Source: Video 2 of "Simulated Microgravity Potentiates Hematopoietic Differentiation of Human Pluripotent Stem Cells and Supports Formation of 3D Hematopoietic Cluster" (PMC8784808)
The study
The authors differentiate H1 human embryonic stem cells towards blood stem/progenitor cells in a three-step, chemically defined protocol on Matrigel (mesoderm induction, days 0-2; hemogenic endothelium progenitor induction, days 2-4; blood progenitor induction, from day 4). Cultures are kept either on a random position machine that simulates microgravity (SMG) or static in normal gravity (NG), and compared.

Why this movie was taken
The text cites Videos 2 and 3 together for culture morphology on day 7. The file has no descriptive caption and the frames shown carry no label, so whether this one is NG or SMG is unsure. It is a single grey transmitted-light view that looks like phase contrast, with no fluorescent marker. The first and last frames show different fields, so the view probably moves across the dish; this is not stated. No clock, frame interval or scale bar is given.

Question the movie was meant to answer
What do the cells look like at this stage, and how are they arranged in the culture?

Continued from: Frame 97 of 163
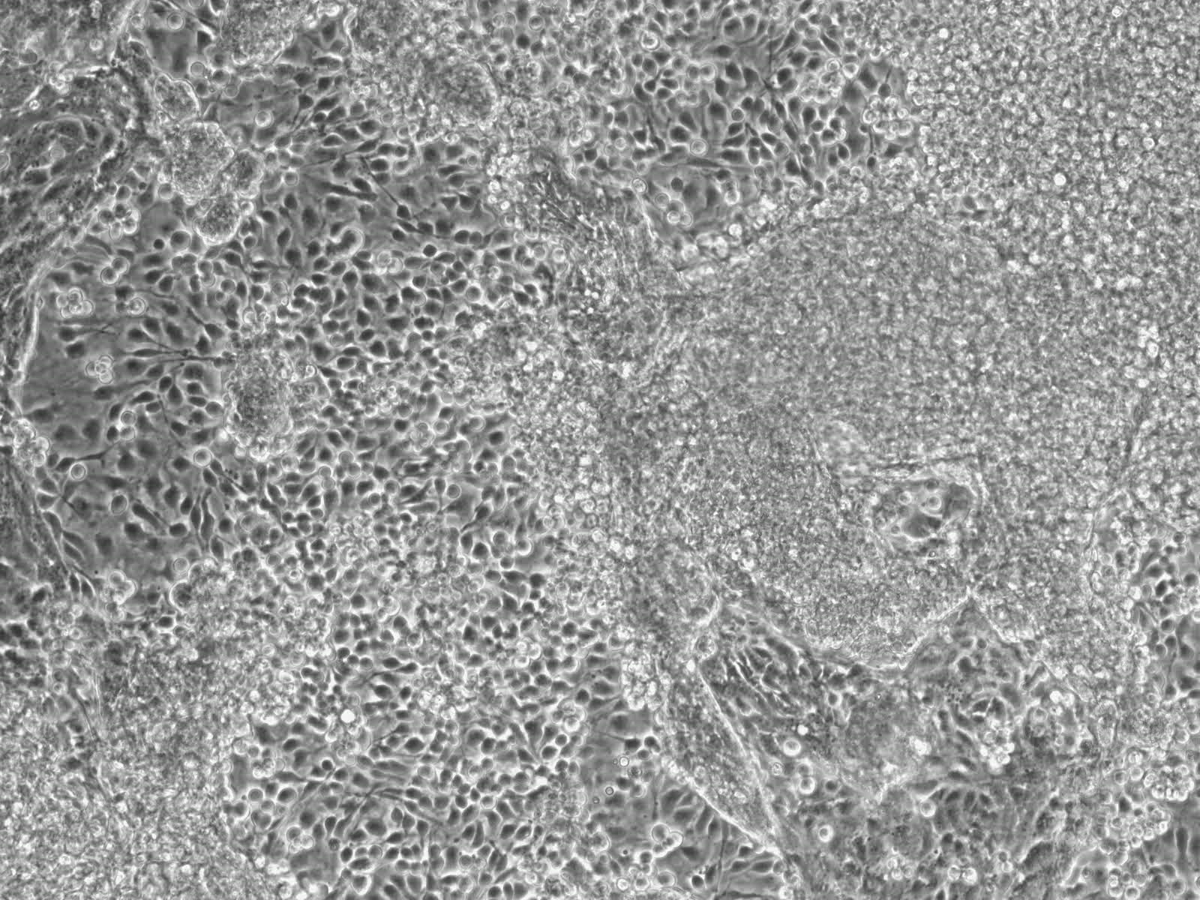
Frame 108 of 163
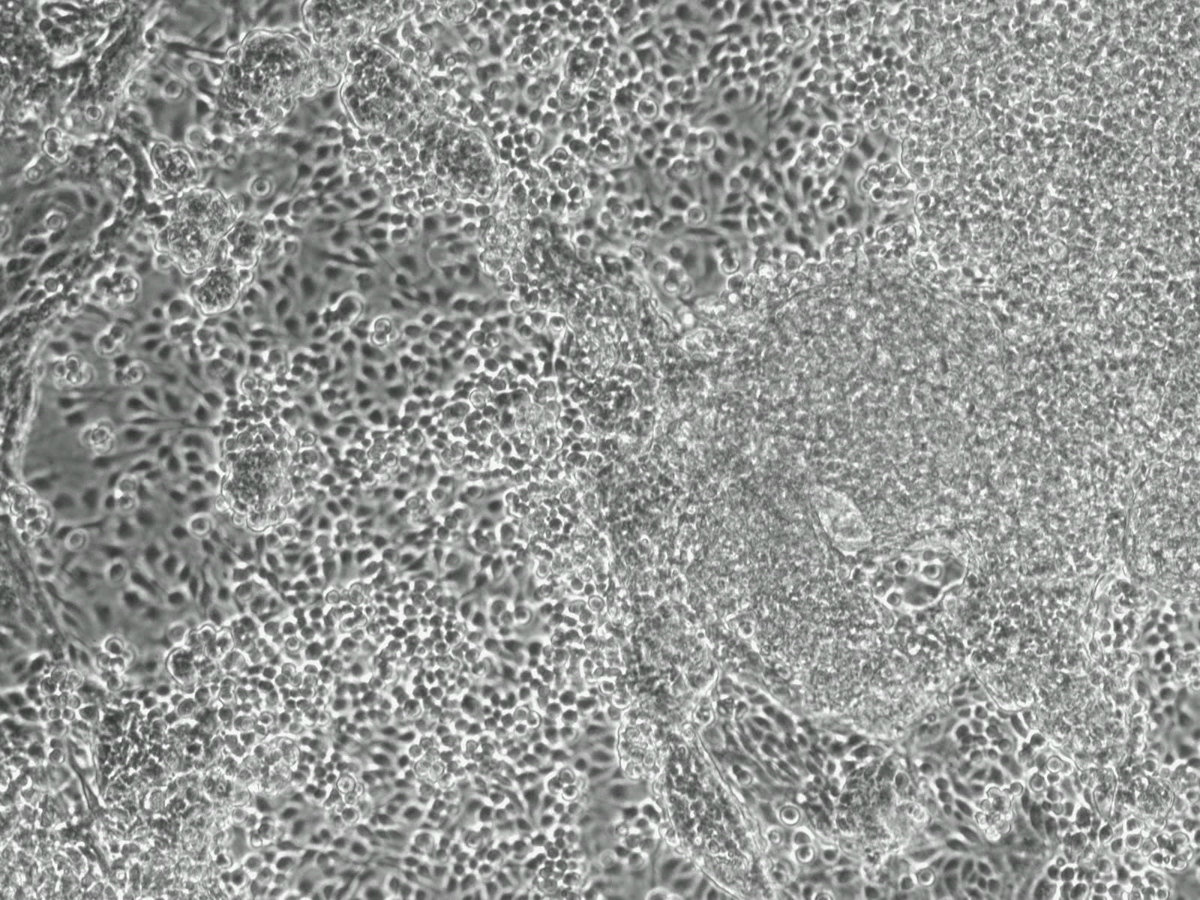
The culture makes no visible biological change: cells keep their neighbours while focus first settles on the flat sheet and then moves off it, probably upward, and the dish then slides slightly. The shift shows how cell height varies with crowding. In the sparse patch, teardrop-shaped cells soften together, so they are thin and well spread. Toward the mound, many crowded cells stay distinct with bright rims, so they are taller, rounded or perched on others, as crowding or an endothelial-to-hematopoietic transition could produce.

The small aggregate on which the tapered cells converge, which I called granular, now resolves into a raised heap edged by separate round cells. It could be a local site of blood progenitor production, with adherent cells at its foot, or a clump that settled or grew there. The lobed aggregate beside the whorl gains smooth, continuous outlines, suggesting that its cells cohere more tightly.

Within the still granular mound, a small oval body beside the pocket becomes sharply bounded again, as it was in earlier views at a raised focus, perhaps a second pocket or cyst.

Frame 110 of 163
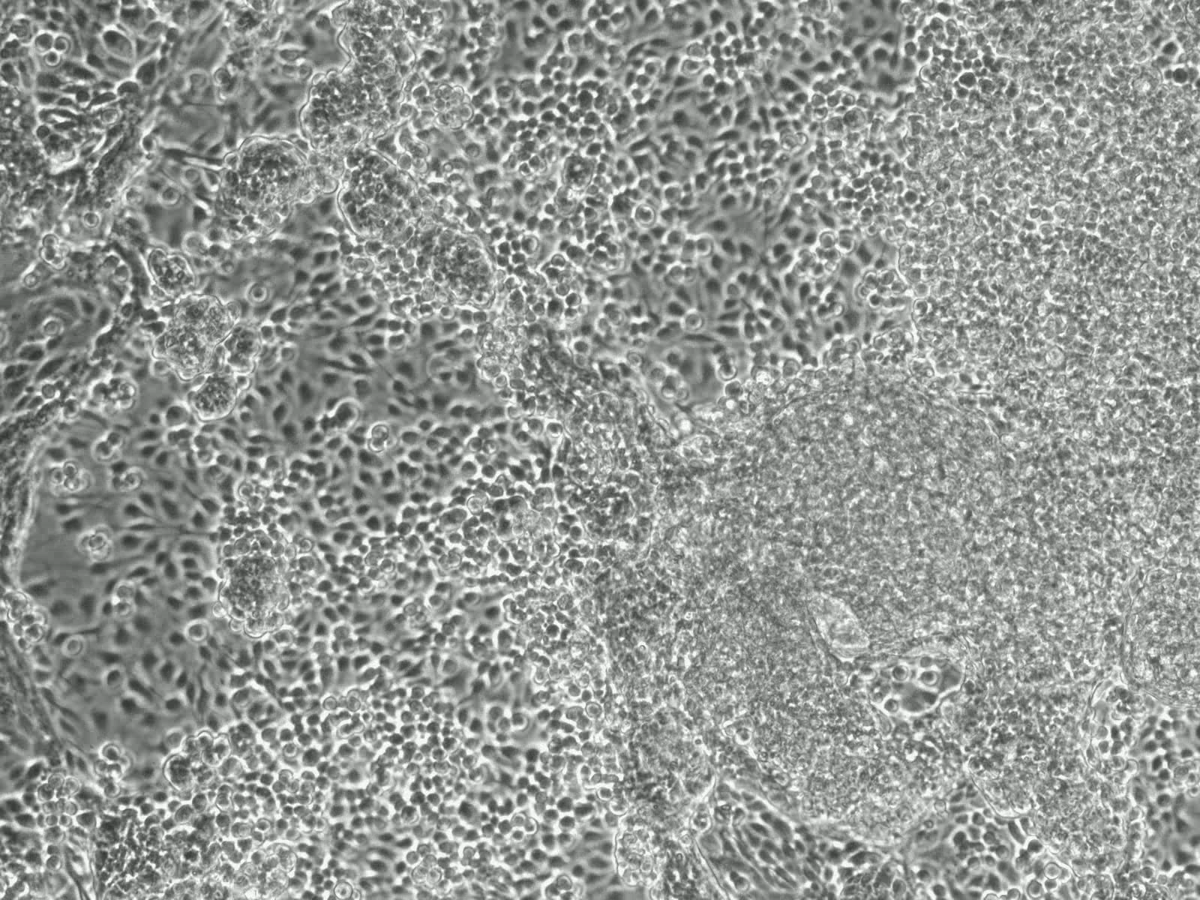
The culture makes no visible biological change: the dish slides, and round cells, clusters, aggregates and the pocket in the mound travel together, with even the groups of three or four round cells keeping their shape.

The newly exposed growth shows that the lobed aggregates are not isolated. Several line up in a chain from the whorl along the edge of the sparse patch, joining the ridge that leads to the central mound. Each has a sharp, scalloped rim and many small cells packed inside, so these are probably raised heaps of rounded cells that stick together, perhaps blood progenitors multiplying without dispersing. They could also be remnants of a retracted, folded sheet or small stem cell colonies. A thin, dark, straight strand runs from the bordering band of layered cells to one aggregate, probably stretched cells or matrix, which favours some pulling at this margin.

Beyond the chain, crowded compact cells again surround small, sparser openings, so the mosaic of rounded and spread cells continues.

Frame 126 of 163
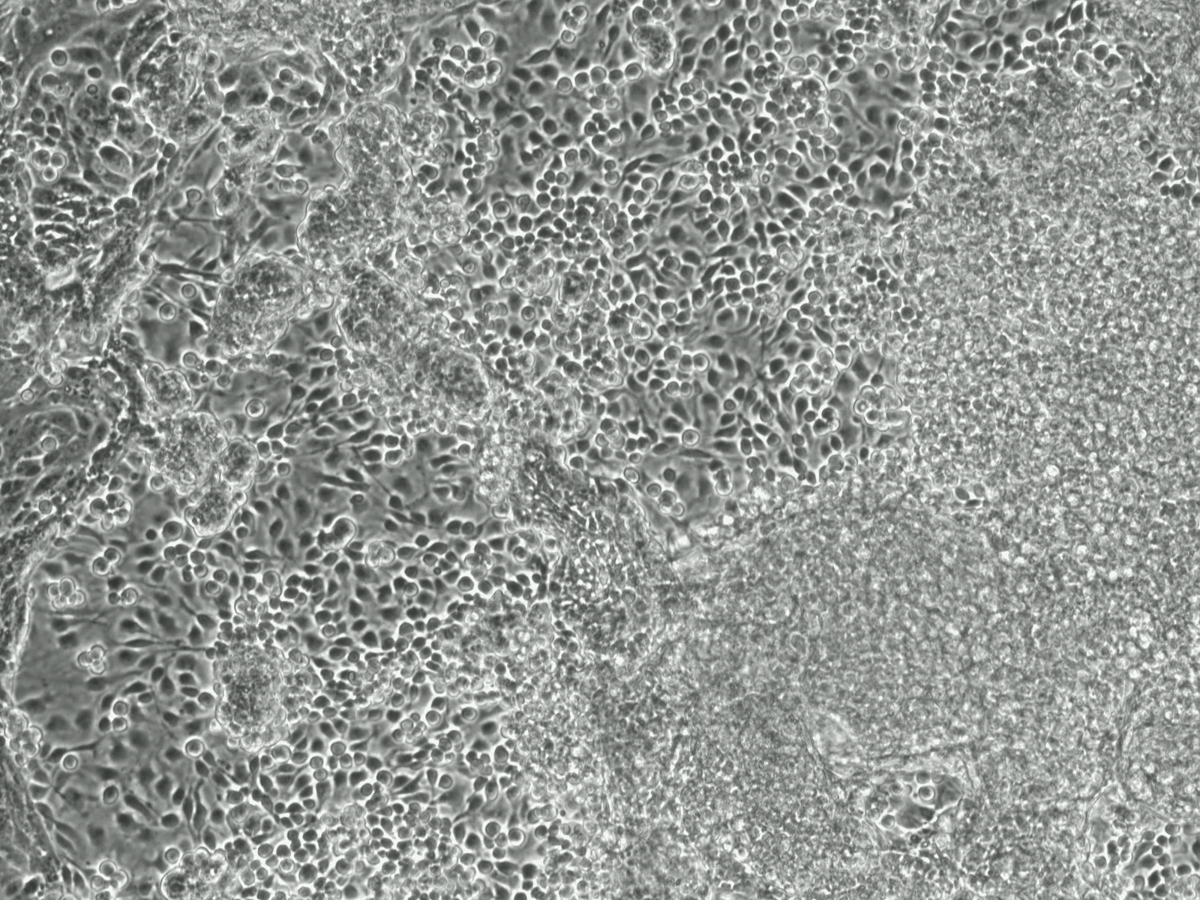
The culture makes no visible biological change: while the view holds, cells and small round groups keep their places as focus passes above the sheet and then settles on it; the dish then slides. The sweep strengthens the case that the aggregate chain is raised. Its scalloped rims outlast the sheet cells when focus rises, then turn hazy as the sheet sharpens, as expected of cohesive heaps standing over adherent cells.

At the lower level, teardrop cells in the sparse patch show long, thin processes, some reaching toward the small raised heap. These are probably attachments to matrix or neighbours, which would fit crawling or pulling, although nothing moves. Part of the ridge joining the mound also resolves into tightly packed small cells, so it probably reaches down to the sheet.

The oval body in the mound fades while cells in the adjacent pocket remain visible. My suggestion of a second pocket now looks less likely; a shallow cyst or fold fits better.

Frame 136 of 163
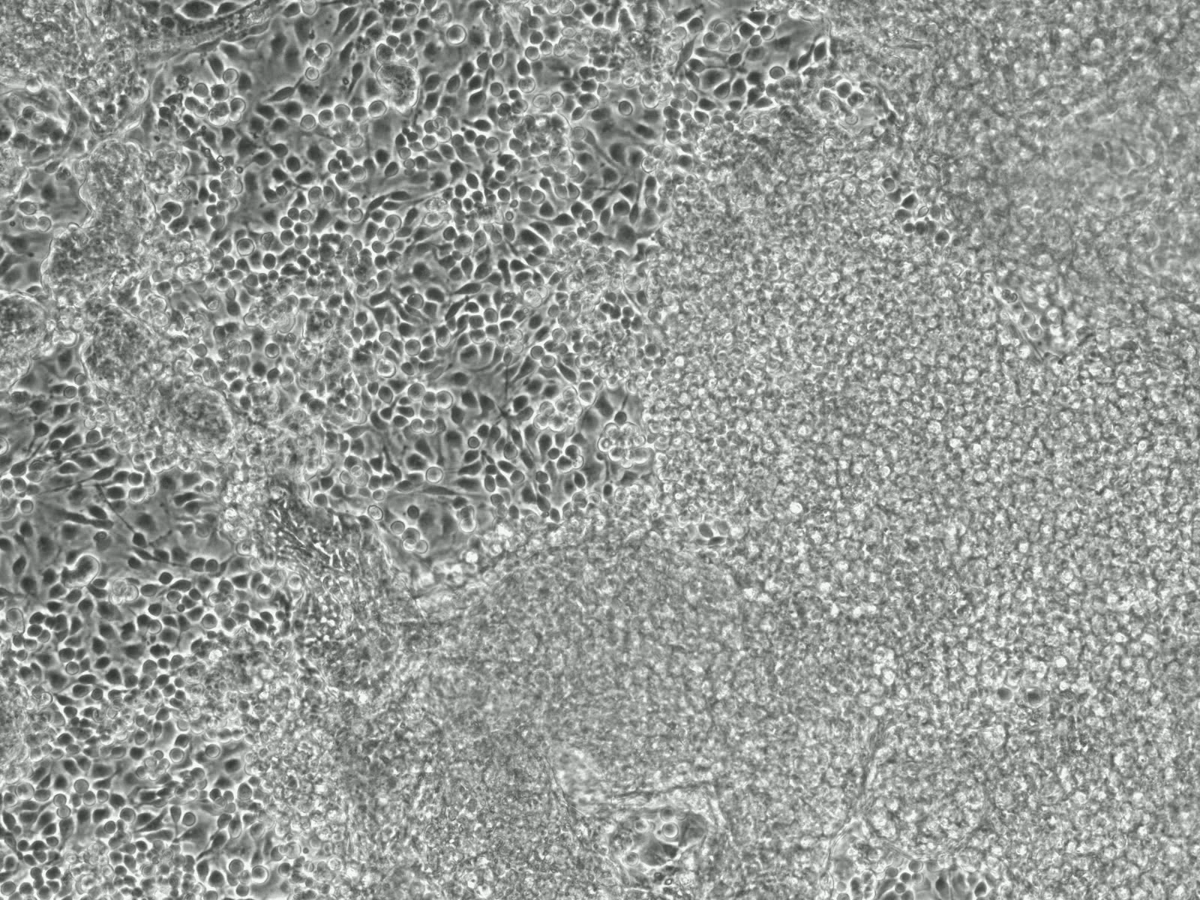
The culture makes no visible biological change: while the view pauses, aggregates, strands and round cells keep their places, then the dish slides and carries them together.

The move shows how far the dense growth extends. The packed, separately outlined round cells form a very broad carpet, wrapping around the finely granular mound. Where the mound meets the sheet, its rim is a sharp arc dotted with bright round cells, but on the far side it grades into the carpet without a clear border. That weakens my frame 97 idea of two distinct kinds of thick growth; they may be one tissue differing in compaction or height.

Beyond the carpet, a hazier mass probably stands at another level. A narrow cleft between the two holds a few dark, sheet-like cells, so adherent cells persist between thick masses and perhaps beneath them. So extensive a carpet could reflect abundant blood progenitors, but overgrown, incompletely differentiated cells would look similar.

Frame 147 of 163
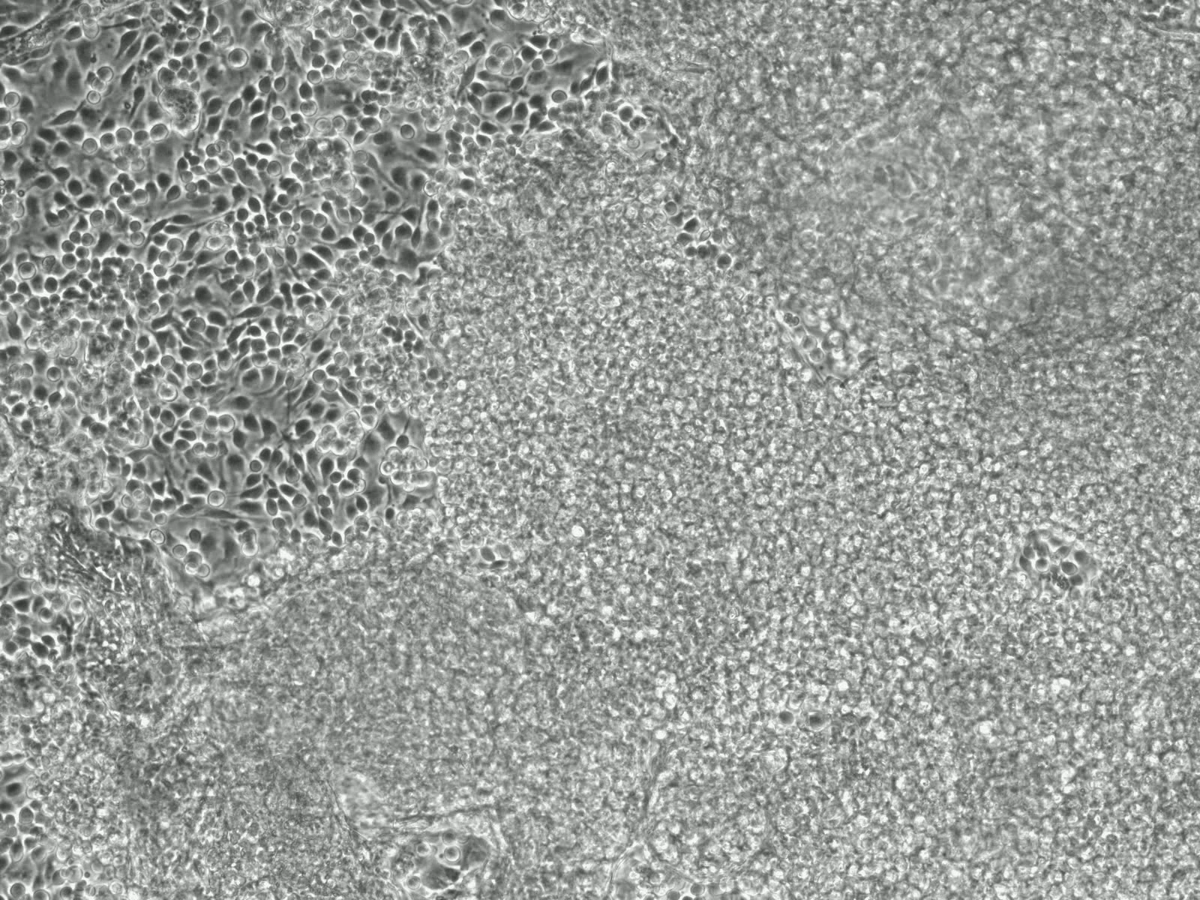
The culture makes no visible biological change: while the view holds, round cells, aggregates and flat cells keep their places, then the dish slides and carries them together.

The slide returns to carpet passed earlier, and shows that it is nearly continuous but not solid. The small, isolated window within it is the island seen early in the movie, and it still holds the same tight group of dark, oval cells with bright outlines, resembling those of the adherent sheet. The dark pair elsewhere in the carpet has also kept its place, so neither the window nor the carpet around it has rearranged over most of the movie. With the cleft cells, these openings strengthen the idea that an adherent layer persists beneath the carpet, although only the openings reveal it.

The hazier mass beyond the cleft now looks less separate. Blurred round cells surround its core and grade into the carpet, while thin dark strands mark part of its margin. It is probably a local dome in the same growth, with stretched cells or matrix along a fold, rather than a different tissue. Neither structure tells blood progenitors from overgrown, incompletely differentiated cells.

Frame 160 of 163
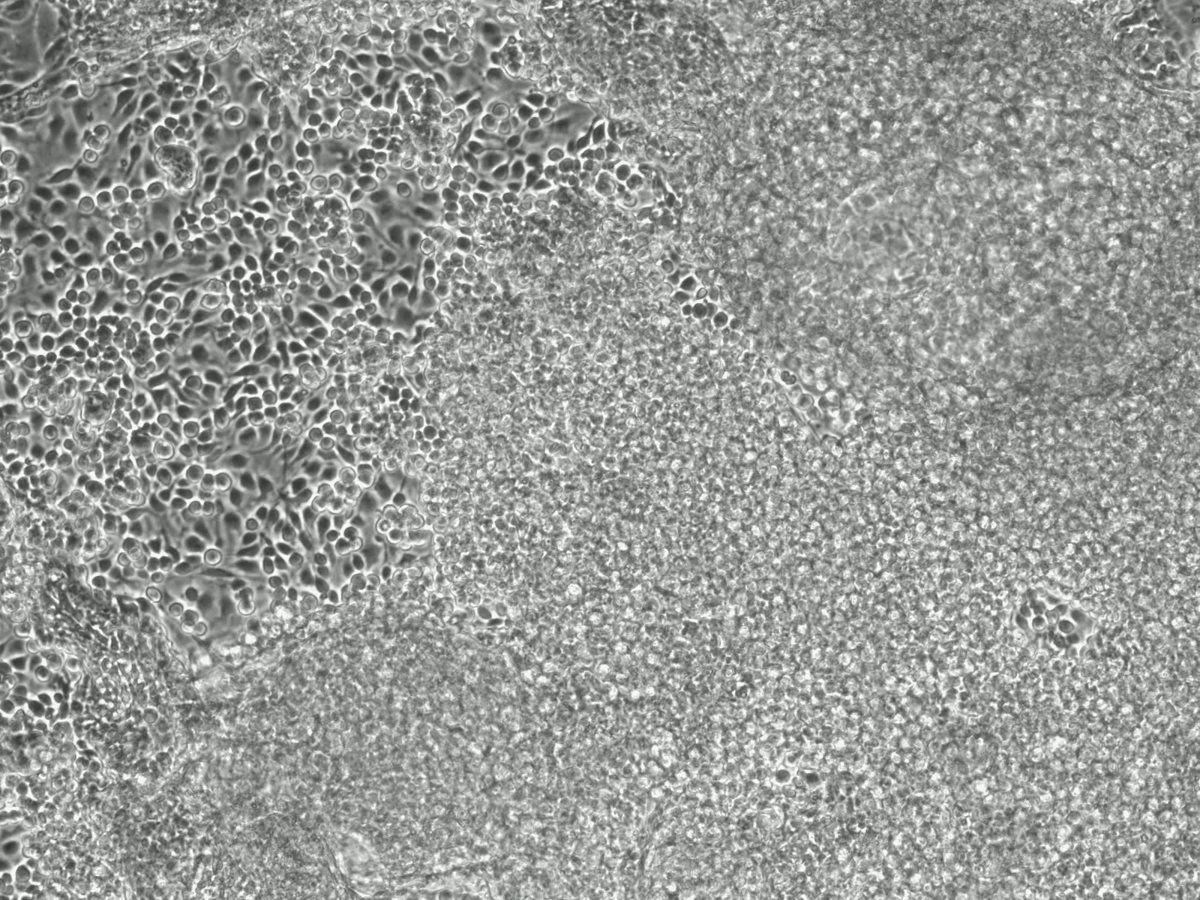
The culture makes no visible biological change: round cells and clusters keep their neighbours while the dish slides, stops, and focus shifts slightly, probably upward. That shift shows that rounded cells in this sheet beyond the central mound are more numerous than they first seemed. Hazy stretches among the elongated cells, especially on the side away from the carpet, resolve into tightly packed, separately outlined small round cells, while flat cells remain visible between them. The haze was therefore probably stacked round cells rather than debris or matrix, and the sheet may pass into the carpet by progressive crowding. Blood progenitors accumulating over their adherent source would look like this, but so would general overgrowth.

A few more dark cells also sharpen within the carpet near the known dark pair. At the newly exposed margins, sparse openings with flat cells appear beyond banded or curved borders, so the carpet and sheet are again interrupted by thinner growth.

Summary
At about day 7, this human embryonic stem cell culture was a mosaic of adherent sheet and thick growth. In related cultures, spindle-shaped hemogenic endothelium releases blood progenitors, with many floating cells by day 7 (PMC11772937); the round cells over flat, spindle and teardrop-shaped cells fit that, but no marker tests it.

The culture showed no visible division, detachment or migration. Elapsed time is unknown; apparent changes came from focus and dish movement. Growth that came back into view, such as a small window of dark cells in the carpet (frames 28 and 155), held the same cells in the same places. Frames 1-22 showed thick ridges and mounds bordering thin sheet. Focal sweeps (frames 8-91) placed many round cells and clusters above an adherent floor, although some compact cells lay within it, and at frame 32 resolved broad dense growth into a carpet of packed small cells. Frames 93-126 showed tapered cells converging on a small heap, and a chain of cohesive aggregates. Frames 136-160 returned to the carpet, with adherent cells visible in small openings. The round cells kept their neighbours during dish movement, so they rest on the culture rather than drift; attached and merely settled cells cannot be told apart this way, and cells floating high in the medium would be out of view.

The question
The movie answers the morphology question partly. The cells range from flat polygonal, spindle and teardrop forms to compact ovals and round, ring-edged cells. Round cells occur singly, in small groups, in grape-like clusters, in raised heaps and in a near-continuous carpet. Frame 1 shows the sheet and clusters best, frame 32 the carpet, frame 86 the height difference, frame 108 the aggregates and mound, and frame 160 the carpet beside a crowded sheet. The movie cannot establish blood identity, progenitor yield or cell numbers. The companion day-7 movie (Video 3) shows a more even sheet of compact and spindle cells with isolated, smooth, raised aggregates, some joined by strands, so the two cultures filmed differ in the fields shown. Because neither is labelled here and each covers few fields, this does not show how simulated microgravity affects the culture.

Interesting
First, round cells gather along mound rims and ridge borders (frames 86 and 96). Edges may favour emergence, or simply trap cells. Confidence is moderate for the pattern, low for the cause. Long-term imaging with a RUNX1 reporter, plus CD34, CD43 and VE-cadherin staining, would show where cells arise.

Second, scalloped aggregates form a chain beside streaming cells and thin strands (frames 108-126). They could be cohesive progenitor heaps, undifferentiated colonies or retracted sheet. Confidence is fairly high that they are raised, low on identity. CD43 and OCT4 staining in confocal stacks would separate these; laser-cutting strands would test tension.

Third, the finely granular mound, with its enclosed pocket, grades into the round-cell carpet on one side (frames 32 and 136-160). They may be one tissue at different compaction, or different lineages. Confidence is low to moderate. Sectioning, E-cadherin and CD45 staining, and spatial transcriptomics would tell. Matched, labelled NG and SMG dishes would test whether gravity shifts the balance.

